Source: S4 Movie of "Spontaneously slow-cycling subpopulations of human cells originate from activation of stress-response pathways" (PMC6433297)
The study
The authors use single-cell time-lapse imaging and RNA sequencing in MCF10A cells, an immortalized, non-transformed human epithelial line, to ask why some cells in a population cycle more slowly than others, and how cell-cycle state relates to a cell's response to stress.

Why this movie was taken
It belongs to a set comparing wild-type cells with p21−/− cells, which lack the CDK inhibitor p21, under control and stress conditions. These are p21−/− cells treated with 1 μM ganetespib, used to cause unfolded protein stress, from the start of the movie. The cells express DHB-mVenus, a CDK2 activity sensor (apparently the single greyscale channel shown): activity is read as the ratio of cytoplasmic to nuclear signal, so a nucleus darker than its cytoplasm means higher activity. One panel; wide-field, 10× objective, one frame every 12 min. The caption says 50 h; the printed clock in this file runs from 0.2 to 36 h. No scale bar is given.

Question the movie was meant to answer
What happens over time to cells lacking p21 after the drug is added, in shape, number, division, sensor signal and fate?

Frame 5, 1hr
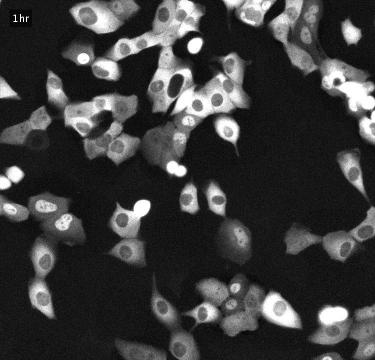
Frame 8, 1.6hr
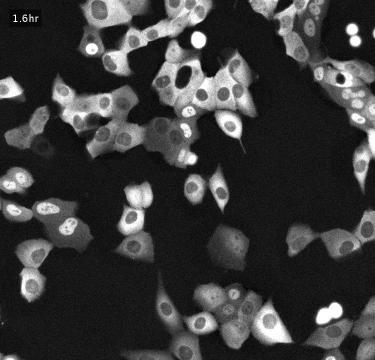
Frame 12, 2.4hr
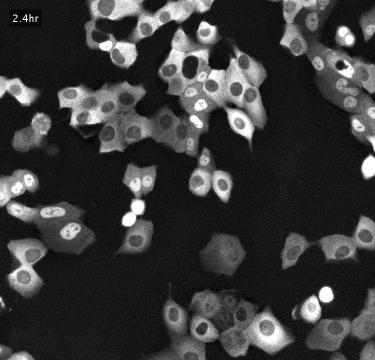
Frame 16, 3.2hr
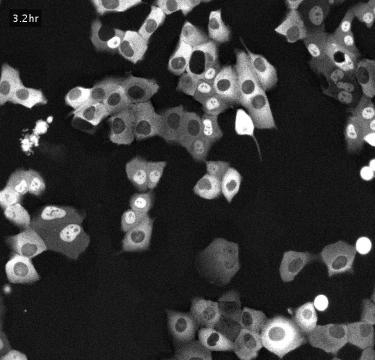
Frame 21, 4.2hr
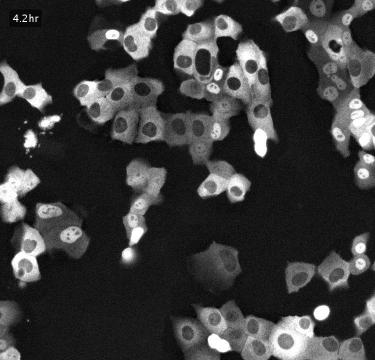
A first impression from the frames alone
A p21-independent, durable CDK2-low state is found in cells that outlast many CDK2-high neighbours. Seen: the upper-left cell shows a sensor-filled, almost stationary nucleus from the first hours to about 27 h. The upper-right cell keeps one past 30 h, and the lower-left sisters to about 28-29 h. Most CDK2-high cells in the central and left-centre groups die between 19 and 26 h. The oval-gap pair is a counterexample, dying CDK2-low at about 9.4 and 14.6 h. Established: p27 and loss of mitogen or CDK4/6 signalling can arrest cells without p21. Inference: a second brake may delay death. The sample is very small, and long-lived cells are the ones most easily noticed.

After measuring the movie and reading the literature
A few p21-less cells stay CDK2-low under stress
Even without the brake protein p21, 7 of 73 cells had CDK2 switched off ten hours into a protein-folding stress drug, some for most of a day, but in this one film they did not measurably live longer than their CDK2-active neighbours.

The survival claim fails to reach significance in every form I tested, and the experiments that would name the brake (p27 or CDK4/6 reporters, p21 staining) cannot be run from this film. What holds is the state itself.

These cells lack p21, the inhibitor the paper holds responsible for switching CDK2 off under stress. All four named cells nevertheless stay CDK2-low. The upper-left cell keeps a bright nucleus in dim, spread cytoplasm until it bursts at about 27.3 h. The upper-right holds the pattern to about 30 h, with debris from a dead neighbour against it after 19 h. The lower-left pair corrects the first reader: a CDK2-high mother divides at 8 h, under drug, and both daughters then become CDK2-low for about 19 h. Ratios are underestimates, since many nuclear pixels are near saturation. Many other early low cells lose the state by about 9.6 h.

I took every readable cell at 10.2 h and followed it to death. Seven of 73 were CDK2-low, against 26 of 48 in wild-type under the same drug. Four of the seven died late, two died at about 13 and 15 h, one left the field. Median death was 27.3 h against 23.8 h, but the hazard ratio of 0.72 is within chance (p=0.44), and with sisters as one lineage the medians coincide. Twelve of 66 CDK2-high cells outlived 27.3 h; three outlived 30.3 h and reached about 35-36 h. Reclassifying doubtful cells moves the ratio between 0.55 and 0.86, never significantly; the four picked cells alone give p=0.18.

This does not prove no effect. The ratio is always below 1, and a halved hazard would be found only about a quarter of the time. The reading separates wild-type from knockout, yet misses in the wild-type film the low/high difference plotted in S7A.

The text says p21-/- cells cannot enter the spontaneous low state, but Fig 4B,C plots a few that do. Fig 5 and S7 do not split p21-/- survival by CDK2 state. The nearest outside paper names a residual p21-independent quiescent fraction in lung cancer lines and suggests p27 or p57; CDK4/6 inhibition can arrest cells without p21 or p27. What is new is narrow: the residual state in these cells under ganetespib, including after one mitosis under drug. Cause and benefit are untested; splitting deposited p21-/- traces by CDK2 state would settle the benefit.

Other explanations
1. Real protection by a p21-independent brake (about 20-25%). For: 4 of 7 low cells die at 27-31 h; HR below 1 throughout. Against: never significant; two of the four are sisters; 2 of 7 die at 13-15 h; the longest-lived cells are CDK2-high; wild-type low cells survive better than p21-/- low cells (chi2 20.6, 26 v 7), so the low state alone does not restore wild-type survival.
2. Contaminating p21-positive cells (about 10%). For: would explain a long low state. Against: all four named cells die by 31 h while 19 of 26 wild-type low cells had no death read by 36 h. Untested without p21 staining.
3. Sensor or optical artefact (saturation, thin cytoplasm; about 5% for the state). Against: dim spread cytoplasm is visible and nucleoli resolve.
4. Already dead cells. Against: clear burst at death in the upper-left cell. The upper-right cell after frame 95 is the least secure.
5. Local position or crowding. The upper-left cell's CDK2-high neighbour also lives to about 25 h. Untested.

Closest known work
PMC6433297 (opened; source). Same: CDK2-low cells outlive CDK2-inc under 1 uM ganetespib; rare CDK2-low p21-/- cells in Fig 4. Differs: p21-/- survival not split by CDK2 state.

PMC11876327 (opened, passages; nearest for the state). After p21 knockout in lung cancer lines a small quiescent fraction often remains; called p21-independent, with p27 or p57 suggested. Differs: cancer cells, no ganetespib; no survival split of that fraction in the passages read.

PMC8596008 (opened, passages). CDK4/6 inhibition arrests RPE1 cells without p21 or p27. Differs: no stress-survival question.

PMC4259452 (not opened; abstract). Ganetespib lowers cyclin D1 and pRb, reduces Akt/ERK signalling and induces p21, with G0/G1 arrest. Differs: colorectal cancer lines, population level.

PMC4001917: not in the open collection.

Left as new: only that the residual state is seen in p21-/- MCF10A cells under ganetespib, entered by both daughters of one mitosis under drug and kept about 19 h.

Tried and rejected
Automatic bright-nucleus counting picked up debris and rounded cells (59 'low' at frame 139) and was not used. Automatic tracks of cell 1 jumped to its neighbour between frames 91 and 107; replaced by bright-peak following and close-ups. Automatic C/N fell below 1 for cells whose nucleus is visibly darker (e.g. cells 52 and 68), against the class I gave them by eye; about 15 'high' cells had landmark C/N below 1.3, and dropping those did not change the result. Deaths were read by one unblinded reader from 8-frame strips; crowded and edge cells are uncertain or censored, and several wild-type tracks drifted. A landmark at drug addition was not attempted: cells move fast and crowd early.

